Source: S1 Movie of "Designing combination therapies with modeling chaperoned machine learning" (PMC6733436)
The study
The authors build a computational model of how single cancer cells respond to cisplatin (a DNA cross-linking chemotherapy drug), alone or combined with the ligand TRAIL, and test its predictions by live imaging of cultured human HCT116 colon cancer cells.

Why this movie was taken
It is the cisplatin-only condition, to be compared with two other movies (TRAIL alone, and both drugs together). Cells are the HCT116 p53-VKI line, in which one endogenous p53 allele is tagged with Venus; yellow reports p53-Venus level, over a phase contrast image (grey) used to judge cell morphology and fate. The line also carries a nuclear mCerulean marker, which the caption does not list as shown. Cisplatin (6.25 μM) is added 1.5 hours into the movie, between frames 5 and 6 according to the data files. Single field, one image every 15 min for 74 h, at 37°C and 5% CO2. Time stamp at top left; scale bar 30 µm. Yellow contrast is the same in all three movies.

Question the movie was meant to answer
How do the p53 level and the fate of individual cells change over time after cisplatin is added, and how much do cells differ from one another?

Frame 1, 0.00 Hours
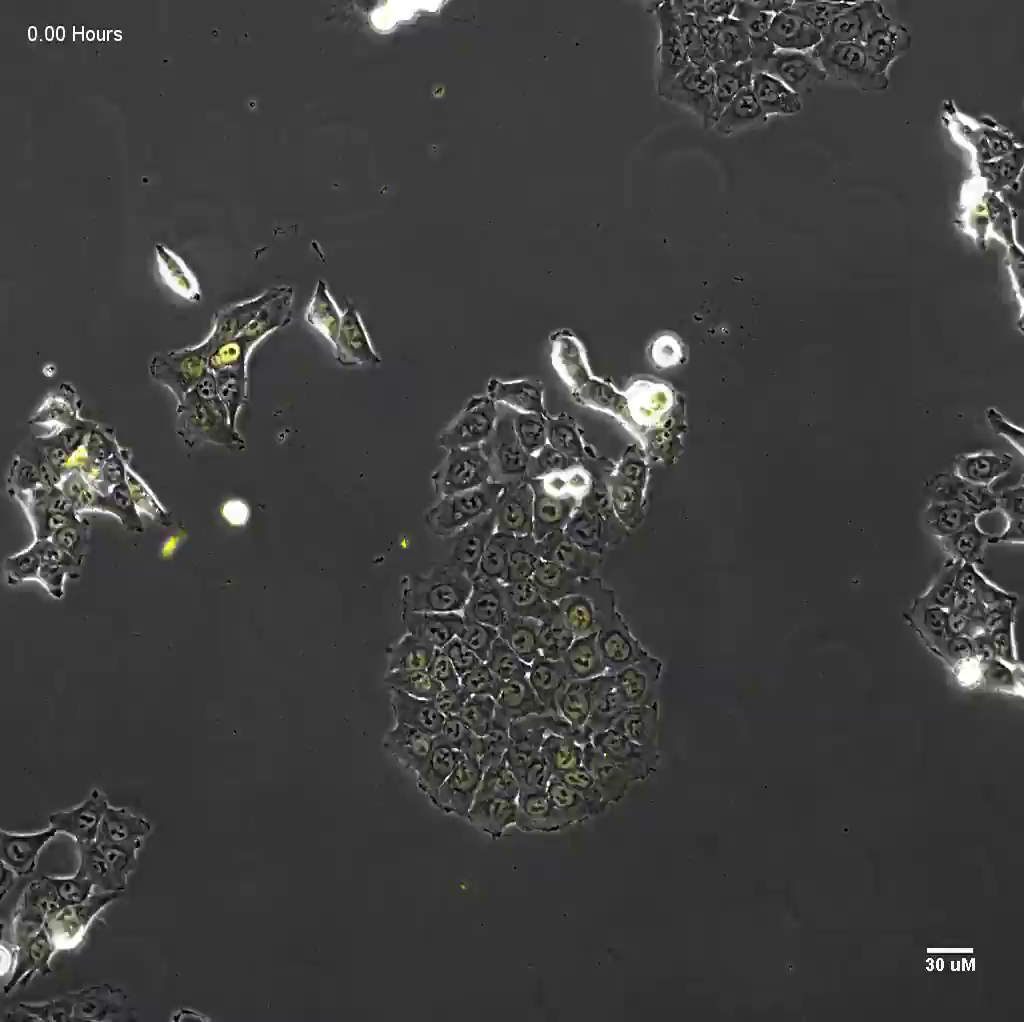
These HCT116 cells are an epithelial colon cancer line growing as flat, cohesive islands, and before any cisplatin they are attached, spread and apparently proliferating. Cells in the large central colony meet edge to edge, with intact nuclei and prominent dark nucleoli. A pair of rounded, refractile cells within it is probably two daughters finishing division, when cells normally loosen from the substrate.

In unstressed cells, p53 is made continuously, but MDM2 tags it for degradation, so it stays scarce. Accordingly, p53-Venus is faint or barely detectable in most nuclei. The cells are not uniform, though: nuclei in the lower part of the central colony are slightly brighter than those in the top colony, and one cell in a small island to its left has a far stronger nuclear signal. Spontaneous DNA damage, perhaps from replication, could explain such a cell. Very bright signal in rounded bodies and loose fragments may be autofluorescence from dead material rather than p53.

Cisplatin, due at 1.5 h, cross-links DNA and stalls replication. From other work, ATR/ATM signalling then frees p53 from MDM2, and p53 induces both arrest genes such as p21 and death genes such as PUMA. The experiment asks how this shared response leads individual cells to different fates.

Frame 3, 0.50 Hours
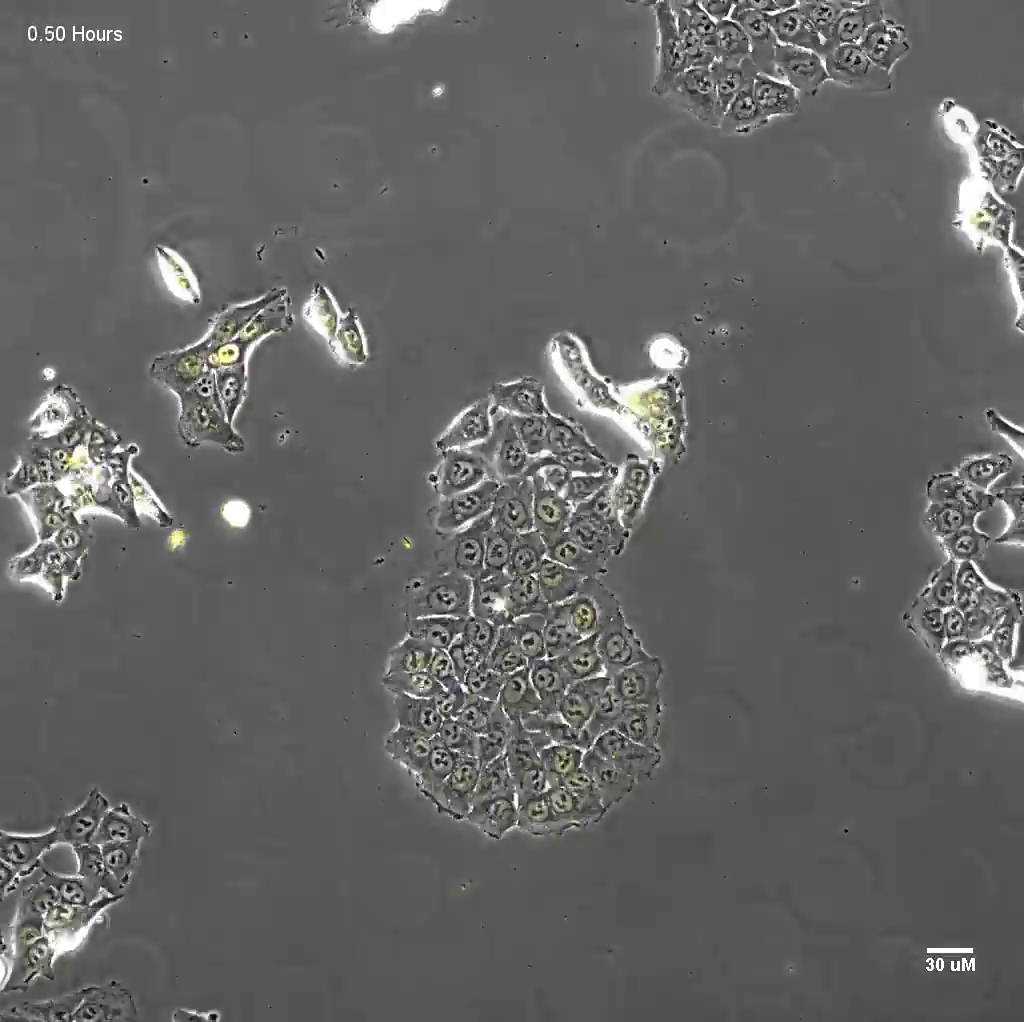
The two rounded cells in the central colony re-attach and spread, which supports the earlier reading that they were daughters finishing division. They lose their refractile halo within about 15 to 30 minutes and settle as flat cells among their neighbours, as expected when cells leaving mitosis relax their rounded cortex and rebuild adhesions. The rounded, Venus-bright cell beside the colony's upper edge also flattens, so it was alive. As it spreads, it begins to show a cluster of small Venus-positive bodies instead of one clean nucleus, so it probably left a faulty mitosis. Since no drug has been added, such errors belong to this line's baseline instability. In the left-hand colony, a refractile edge cell contracts further, perhaps entering mitosis, though retraction is also possible.

p53 shows no convincing shift: most nuclei remain faint, and the strongly positive cell in the small island stays bright. The phase background has lightened, so the paler Venus overlay does not show p53 loss. Cisplatin is still to come, making these differences the baseline variability.

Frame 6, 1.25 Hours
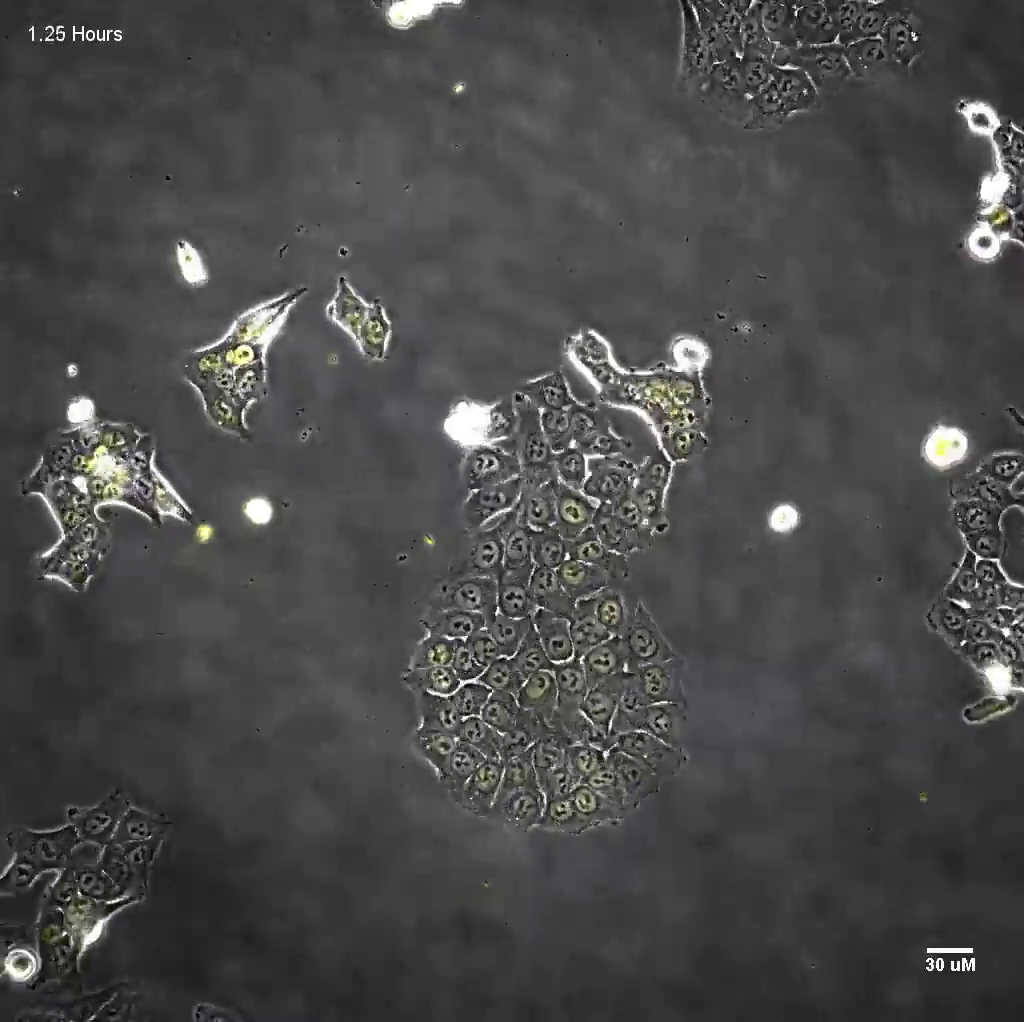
The cells have probably just met cisplatin, but show no clear response yet. The data files place the addition between clock 1.00 and 1.25 h, so my earlier statement that it was due at 1.5 h probably does not match this clock. Adding medium would also explain the abrupt shift in position and background, and why rounded bodies appear in the empty space between colonies, one Venus-bright. These are probably detached cells carried in and resettled, not cells killed within minutes.

Attached cells keep intact nuclei and cell-cell contacts. A cell at the edge of the left-hand colony rounds up by 0.75 h, before the drug, and stays round, so mitosis or loosening is likelier than drug toxicity. p53-Venus still varies: the small island's bright cell persists. Nuclei stand out more against the darker phase background, which is not evidence of p53 induction. Cisplatin must first enter, become aquated and bind DNA; p53 normally accumulates over hours.

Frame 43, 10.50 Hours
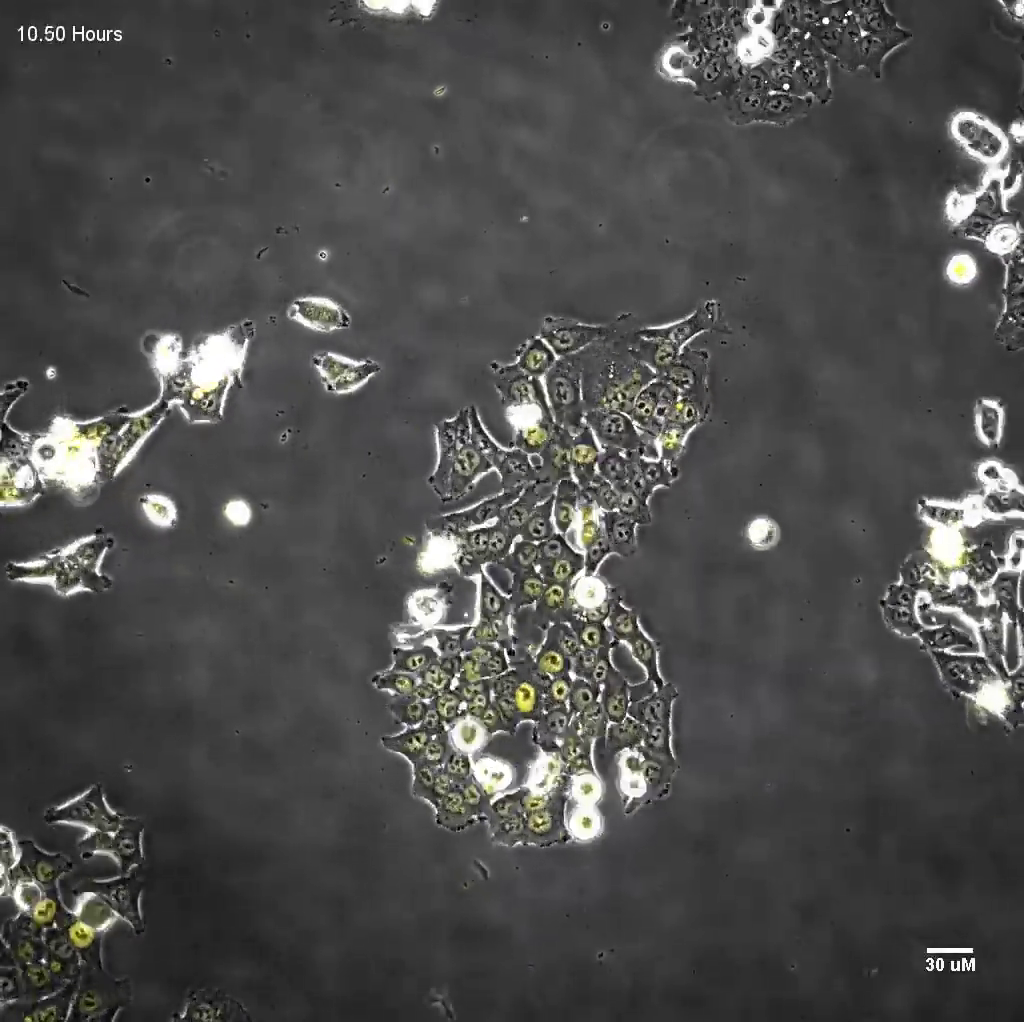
The colonies are now mounting a p53 response, but an uneven one. About nine hours after cisplatin, p53-Venus is above baseline in many nuclei of the central colony's lower half and in several cells of the lower-left colony, while the top colony stays faint. The rise is gradual, fitting slow adduct formation and p53 stabilisation. The brightest central nucleus was already moderately positive at drug addition, climbs steeply from about 5 h and reaches roughly six times its starting signal by about 9 h, so prior damage or cell-cycle stage may bias the response.

Division has clearly not stopped. In the central colony, cell after cell rounds up, becomes a smooth two-lobed pair and spreads again, and several such pairs are present at 10.5 h. In the two-cell island both cells round up by 2.75 h, one is a Venus-positive doublet by 5.5 to 6 h, and they re-spread by 7.5 h. Cells past S phase at exposure could still divide before arrest takes hold.

Cells also retract and pull apart, opening a mid-colony gap that largely closes by 10.5 h, so adhesion loosens reversibly. One rough-surfaced cell at that colony's edge may be dying, but widespread death is not evident.

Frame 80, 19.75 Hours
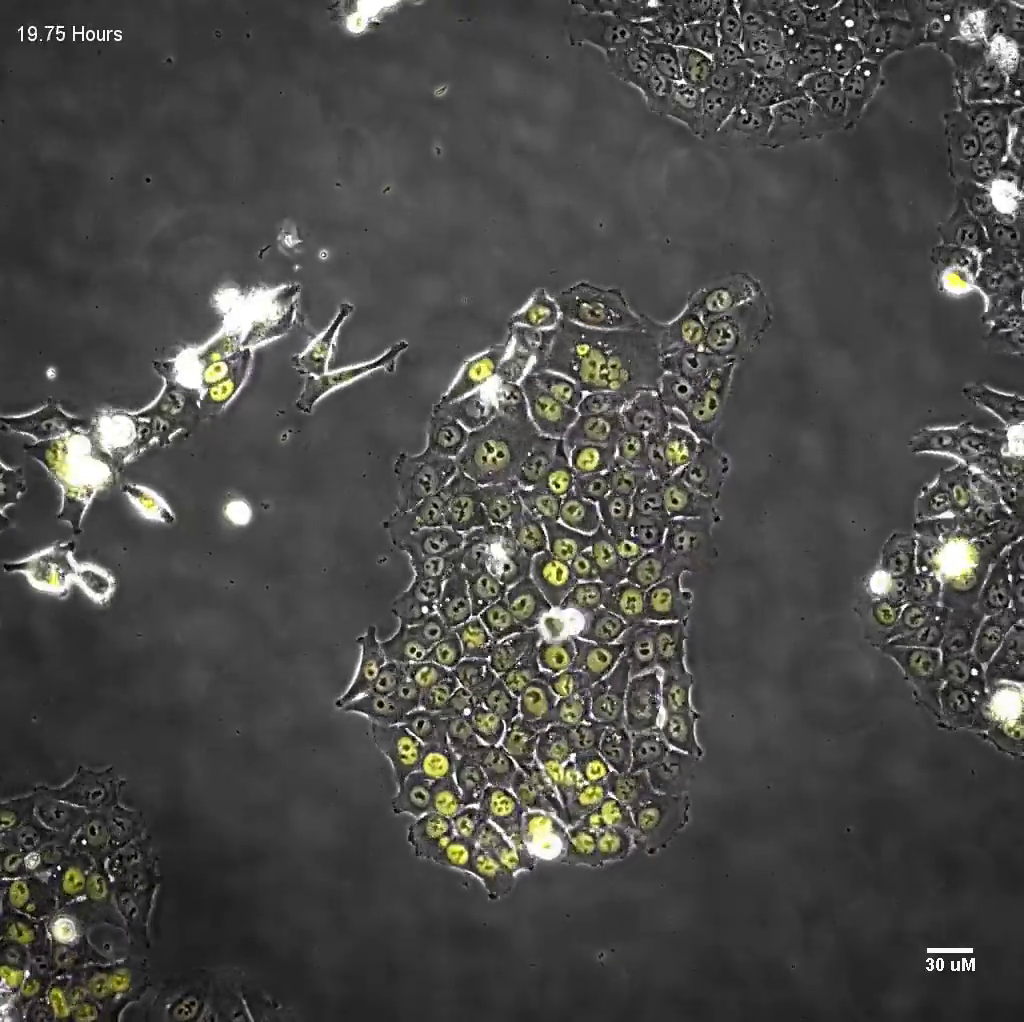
The p53 response has spread and strengthened. By about 18.5 h after cisplatin, most nuclei in the central and lower-left colonies carry p53-Venus above baseline, strongest at the central colony's lower margin. The top colony stays mostly faint, possibly through clonal differences, though uneven illumination could add to the field-wide gradient. The earlier brightest central nucleus, meanwhile, falls from about 14 h to roughly half its peak by 19.75 h. Its nucleus broadens only modestly, so MDM2 feedback is likelier than dilution alone.

Rounded cells become much scarcer after about 12 h, and the cells re-spread, closing the gaps into a cohesive sheet. Fewer mitotic entries would fit arrest, probably with p21 contributing, but arrest is incomplete. At the colony's left edge, a p53-positive cell is a rough ball at 12 to 13.25 h, elongates into two lobes at 13.5 h and lies flat with two nuclei by about 14.5 h, so it divided. In the centre, another p53-positive cell, flat at 19.0 h, is round by 19.25 h and two-lobed at 19.75 h.

Death is uncertain. A second rough body at the left edge flattens raggedly by about 14 h and leaves a small refractile remnant. Most p53-positive cells remain attached, so raised p53 alone has not yet committed them to death.

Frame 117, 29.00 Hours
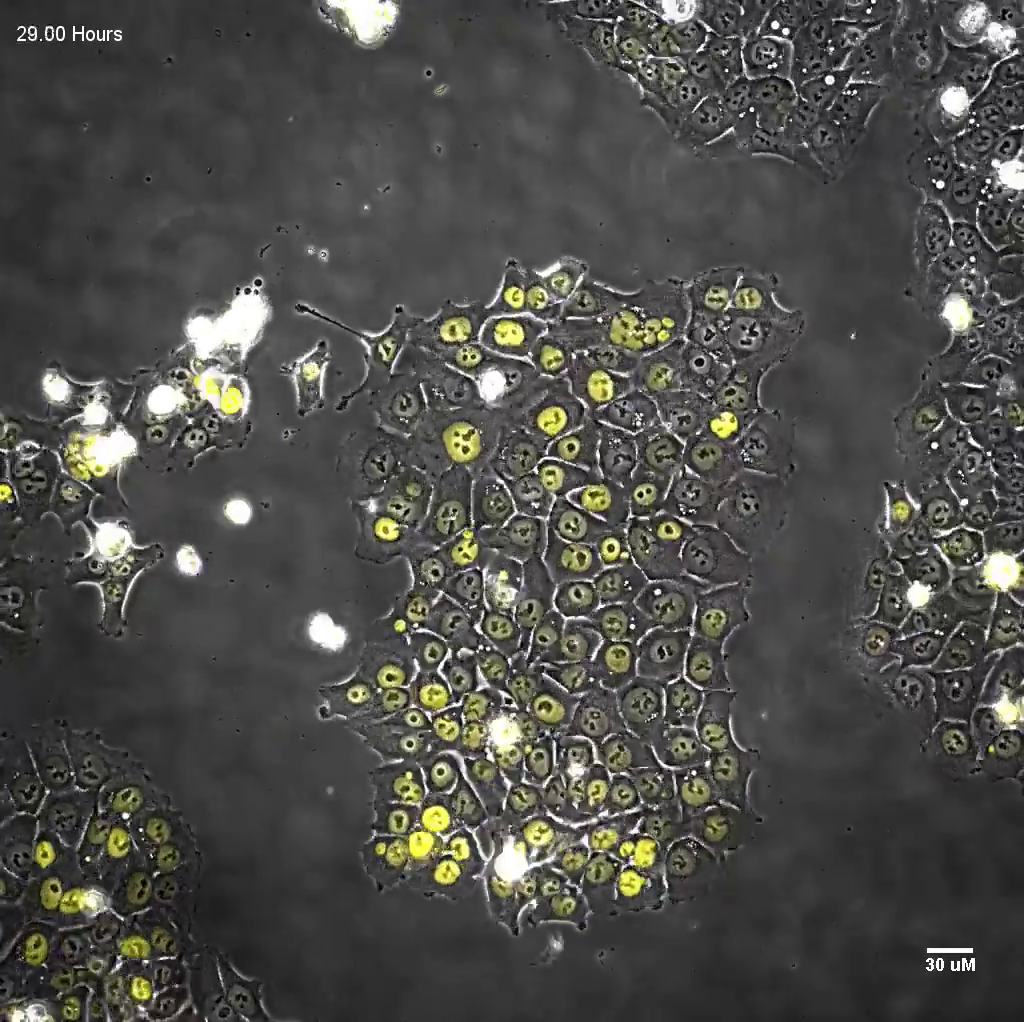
The colonies now look mostly like a sheet of growth-slowed, living cells that hold p53 high and keep enlarging. Division has not ceased: the two-lobed cell of 19.75 h flattens into two p53-positive daughters by about 20.25 h, and a fainter neighbour rounds at 20 h, splits into two lobes and flattens by about 21 h. Rounded pairs are then rare. The central colony nevertheless widens steadily as its cells and many nuclei become broader: probably growth continuing with little division, plus spreading. In other HCT116 work, prolonged cisplatin gives G2 arrest and then a p53- and p21-dependent tetraploid G1 arrest (PMC3613405), which would fit large nuclei.

p53-Venus rises further in scattered nuclei of the upper central colony, including one very large nucleus, while adjacent cells stay dim. The top colony remains faint except for a modest rise along one margin. The cell with many small p53-positive nuclear bodies persists and brightens. Its nucleus was already fragmented before the drug was added, so cisplatin did not cause that faulty division, yet the cell still mounts a p53 response and survives.

Death remains limited: a few refractile bodies appear within or beside the colonies by 29 h, but some could be drifting dead cells. One elongated cell meanwhile crosses from the small island and reaches the central colony, so motility persists.

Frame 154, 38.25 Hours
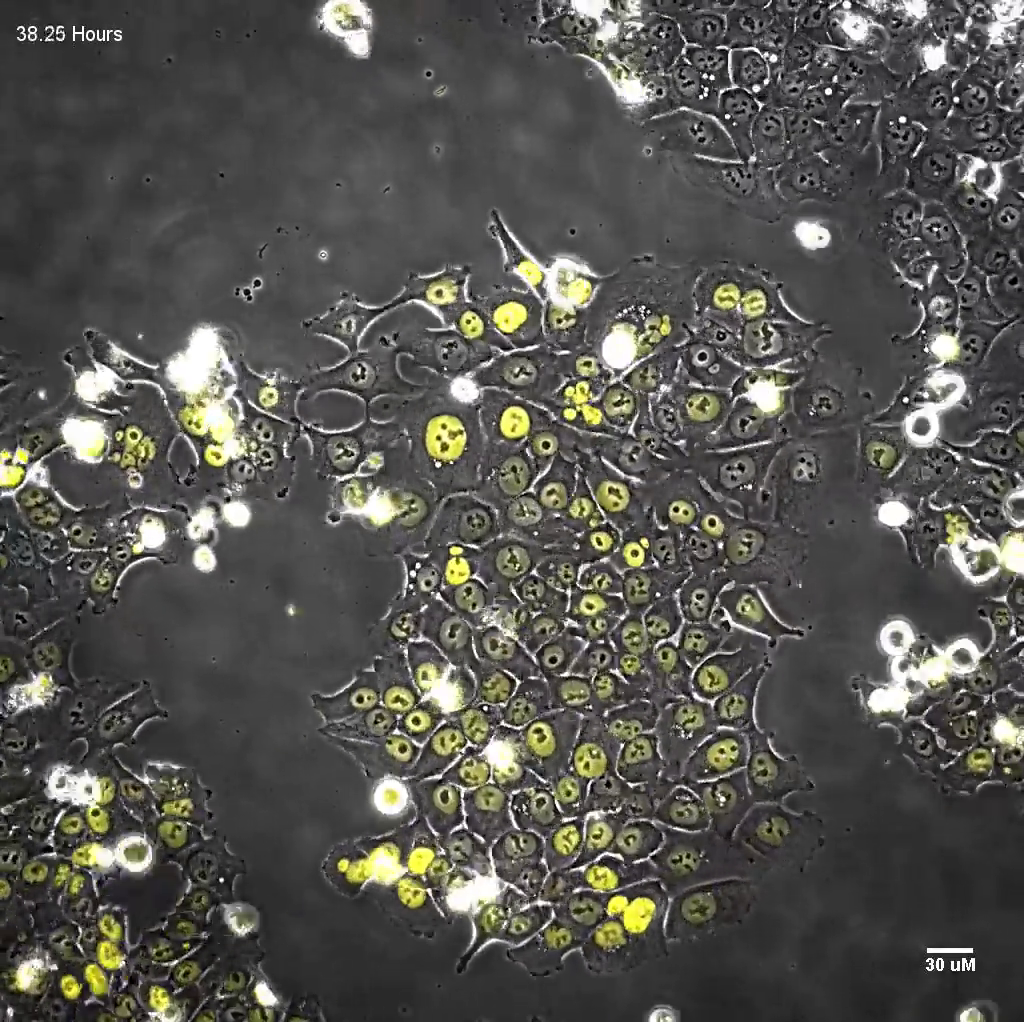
The partly arrested population is now splitting into different fates, with cell loss and faulty division attempts adding to survival. At the central colony's left edge, a flat p53-positive cell contracts to a spindle by 30.5 h, becomes a rough, blebbing body by 32 h and never re-spreads, consistent with apoptosis. The right-hand colony opens a gap where attached cells stood, and swollen, rounded cells collect there.

Mitotic entry is also returning. A p53-bright cell high in the central colony is smoothly round from 30.0 to about 32 h, then re-flattens by about 33.5 h with clusters of small p53-positive nuclear bodies, probably after a mitosis of some two hours with damaged DNA. More cells there round at 36.75 h and are flat or gone by 38.25 h. From other work, cells held in G2 can eventually adapt and enter mitosis with DNA still damaged (PMC3613405), which may be what happens here.

p53 level alone does not predict fate: the giant bright nucleus survives and brightens, whereas many rounding cells on the right come from a p53-faint region. Survivors still spread, and the small island reaches the central colony.

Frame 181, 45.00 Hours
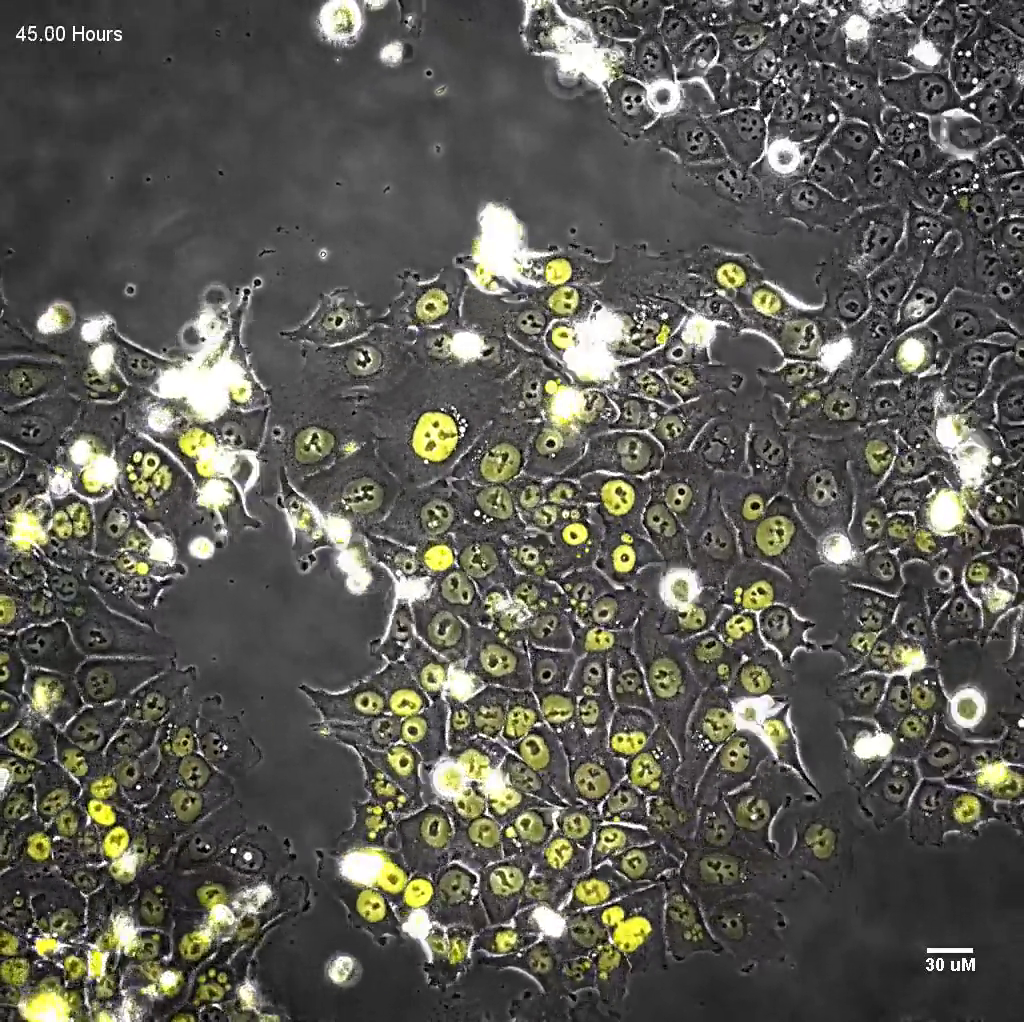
The damaged cells continue to divide into survivors that spread and cells that collapse. In the right-hand colony, much of the gap came from reversible rounding: from about 41 h flat cells, several with small nuclear bodies, occupy places where rounded cells sat. They probably left a disturbed mitosis without properly separating their chromosomes, although the movie does not show the spindle. Spreading from both sides then nearly joins this colony to the central one.

Other cells manage ordinary-looking cytokinesis. Below the giant nucleus, a moderately p53-positive cell is round at 41.25 h, two-lobed by 41.75 h and flat as two neighbouring daughters by 42.75 h.

Still others fare worse. A p53-bright cell beside the giant nucleus contracts from about 40.25 h, blebs and is not seen to re-flatten, so it is probably apoptotic. At the central colony's upper edge, a p53-bright cell pulls out into a spindle, and from about 43.75 h a refractile mass there takes in a second, previously flat p53-bright cell; their fates are open.

The giant nucleus itself stays bright and intact, while the top colony remains faint and attached. High p53 is therefore compatible with either fate, perhaps depending on each cell's apoptotic threshold.

